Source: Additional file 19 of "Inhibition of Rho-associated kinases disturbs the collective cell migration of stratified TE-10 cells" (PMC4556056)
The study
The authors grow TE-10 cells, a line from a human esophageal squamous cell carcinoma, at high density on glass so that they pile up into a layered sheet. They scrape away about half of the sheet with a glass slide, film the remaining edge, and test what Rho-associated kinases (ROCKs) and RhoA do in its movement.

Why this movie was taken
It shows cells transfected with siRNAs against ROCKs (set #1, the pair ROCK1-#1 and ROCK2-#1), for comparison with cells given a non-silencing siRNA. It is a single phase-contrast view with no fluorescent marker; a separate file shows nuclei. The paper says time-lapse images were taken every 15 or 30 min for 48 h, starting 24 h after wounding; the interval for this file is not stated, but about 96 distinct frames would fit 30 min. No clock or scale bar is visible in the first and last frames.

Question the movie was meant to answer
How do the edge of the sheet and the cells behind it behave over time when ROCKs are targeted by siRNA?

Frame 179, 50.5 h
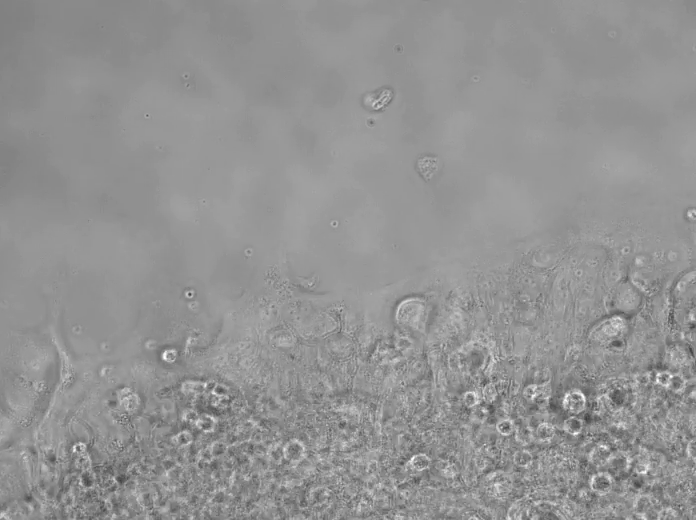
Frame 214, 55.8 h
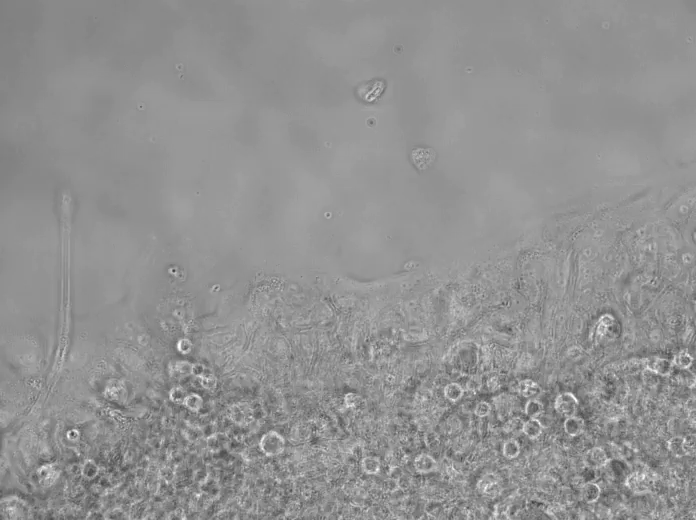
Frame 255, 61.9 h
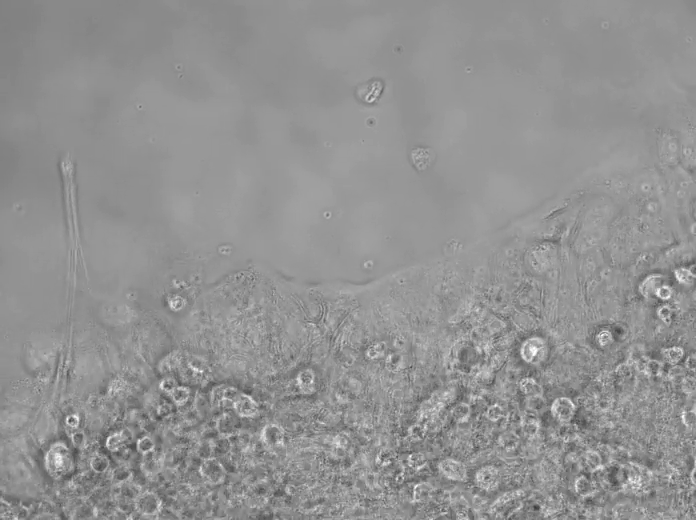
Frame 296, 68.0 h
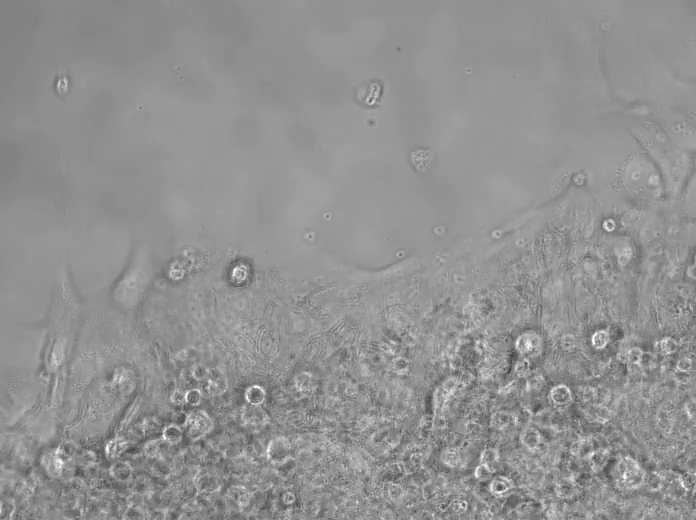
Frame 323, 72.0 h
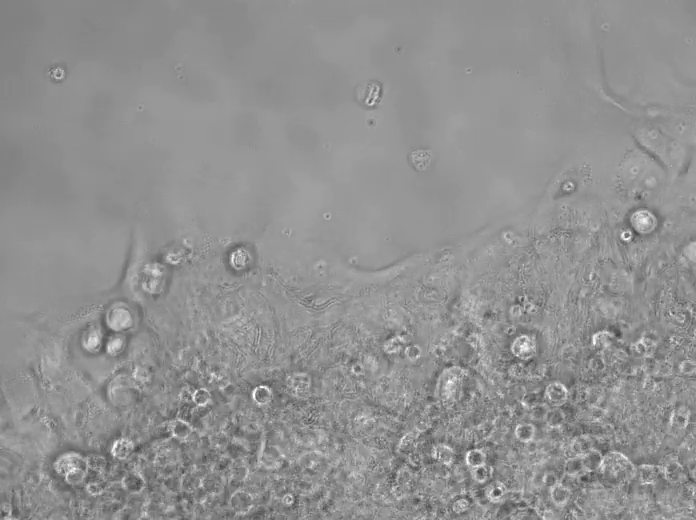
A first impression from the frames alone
The former leader's place yields a multipolar mitosis and later a dying cell: the leader may have been polyploid. Seen: a large cell domes at 56.8 h, has several rounded lobes at 58.1 h and flattens by 59.6 h. A granular, then refractile round body appears at nearly the same place by 66.5 h and persists to 72.0 h. The notes report two large touching nuclei before a cross-shaped chromatin figure, then at least four masses. Known: multinucleate leader cells occur in some healing epithelia, and ROCK loss can cause failed cytokinesis. Inference: the first leader, or its closest neighbour, was binucleate or polyploid; it led, was overtaken, divided abnormally, and one product may have died. Continuity of identity is not shown.

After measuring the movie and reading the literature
Leader dies; binucleate follower divides four ways
In one wound-edge site of one ROCK-siRNA sheet, a small one-nucleus leader cell was caught up by a follower with two big nuclei that divided four ways, and about 8 hours later the old leader, probably not a product of that division, rounded up with a condensed nucleus as a dying cell does.

What could not be shown comes first. There is no death, membrane or DNA-content marker, rates by treatment were not counted, and the leader's nucleus overlaps large nuclei twice (frames 172-217 and 272-282), where a shape fit is consistent with its presence but does not prove its identity. Everything below is one site in one ROCK-siRNA field.

The event itself is real. The margin lifts at about 56.7 h, a large cell rounds, becomes lobed and flattens within about 2.5 h. The companion H2B-GFP file updates on exactly the same frames. It shows two large touching nuclei becoming one four-armed cross (frames 220-231) and then four masses (frame 234), with no large nucleus left over. This is one tetrapolar mitosis.

The dividing cell was not the leader. The leader carries one small dim nucleus, followed alone in open space from the first frames to frame 169. Its area is about 350 px, against 710-1036 px for the two nuclei behind. Those come up beneath it near frame 172. During the cross a small interphase nucleus lies beside it, under the granular cytoplasm that had marked the leader, and after anaphase it is a fifth body.

The later rounding cell is most likely this leader (about 85%). The marginal nucleus brightens in place from 64 (frame 275) to 138 (frame 296), while the granular cell over it rounds and becomes refractile. Four other large nuclei remain nearby to the end, though they were not tracked singly. A daughter touches the small nucleus at the critical time, so a dying product stays possible (about 11%). Death is inferred from form.

Whether the follower was long binucleate or recently fused is open: its nuclei drifted up to 56 px apart with no border seen in phase.

Cause is untested. The siRNA-control field also holds a clear multipolar mitosis; the vehicle and Y27632 fields hold suggestive figures. Knockdown was partial. Literature points both ways.

The paper counts divisions but reports no abnormal class or leader fate; Figs 4-6 and Additional files 18 and 24 do not show it. Multipolar division of binucleate cells, and binucleate daughters from it, are known. What is left is the wound-edge setting, once.

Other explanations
A. The leader itself was polyploid and divided (first reader's main form): for, same place and overlap f172-217; against, its own small nucleus is outside the cross. About 5%. The reader's hedge 'or its closest neighbour' is the part that holds.
B. The rounding body is a product of the multipolar division: for, a daughter touches the small nucleus at f272-282 and the fit cannot part them there; against, the daughter nucleus at (252-255, 290) is still seen after the upper-left body brightens, and four large nuclei are seen at f313-323. About 11%.
C. It fell from the upper layer: against, phase shows the granular marginal cell rounding in place at f282-286. About 4%.
D. Two mononuclear followers fused before mitosis: for, the large nuclei were up to 56 px apart at f142 with a diameter of ~30 px; against, no border visible in phase at f111-166, weak evidence. About 20%.
E. Two mitoses superimposed: against, one cross keeps its shape for four images in one rounded cell. About 5%.
F. ROCK loss caused it: for, ROCK inhibitors or siROCK cause binucleation or multinucleation, and fasudil multipolar spindles, in BRCA2-deficient cells; residual ROCK1 and ROCK2 protein here is about 0.35-0.4 of control; against, the siRNA control has a multipolar mitosis and ROCK inhibition lowered multipolar mitosis in p53-null tetraploid MEFs. Undecided.

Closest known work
Nearest, opened: PMC5355243 (passages): live imaging shows binucleated cells dividing multipolarly, and incomplete multipolar mitosis itself yielding binucleated daughters. Same: both the division and the possible paired-nuclei outcome. Differs: asbestos-treated bronchial and mesothelial cells, no sheet edge or leader.
PMC3208627 (opened, passages): drug-made binucleates enter mitosis; tri- or tetrapolar spindles, more without p53; ROCK inhibition reduced them in p53-null MEFs.
PMC6721694 (opened, passages): polyploid cancer cells from cytokinesis failure or fusion divide more often multipolarly; heat stress, no migration.
PMC10185344 (opened, passages): ROCK inhibition or depletion gives mitotic defects in BRCA2-deficient cells.
Not opened (openings only): PMC6110746, followers elect leaders; PMC7860123, wound-induced polyploidy in fly.
Left as new: only the setting, one mononuclear leader overtaken at the edge by a two-nucleus follower that divides four ways there, with the leader rounding later. Not found in 8 searches of titles and abstracts, which is a limited search.

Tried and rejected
Leader as the dividing cell: rejected by its own separate nucleus. Dying product of the division: disfavoured, not excluded. File-mismatch or repeated-frame artefact: rejected. Against my reading: tracker jumped at f172; backward peak tracking failed before f238; three-nucleus fit gains little in most of f176-217 and was distorted at f176, 190, 193; two-nucleus fit merges leader and daughter at f275-282; GFP sum not strictly constant. ROCK-specificity: not supported. An earlier wording, abnormal mitosis in 3 of 3 other fields, is narrowed to 1 clear and 2 suggestive. DNA content and pairing into binucleate daughters: not measurable here.

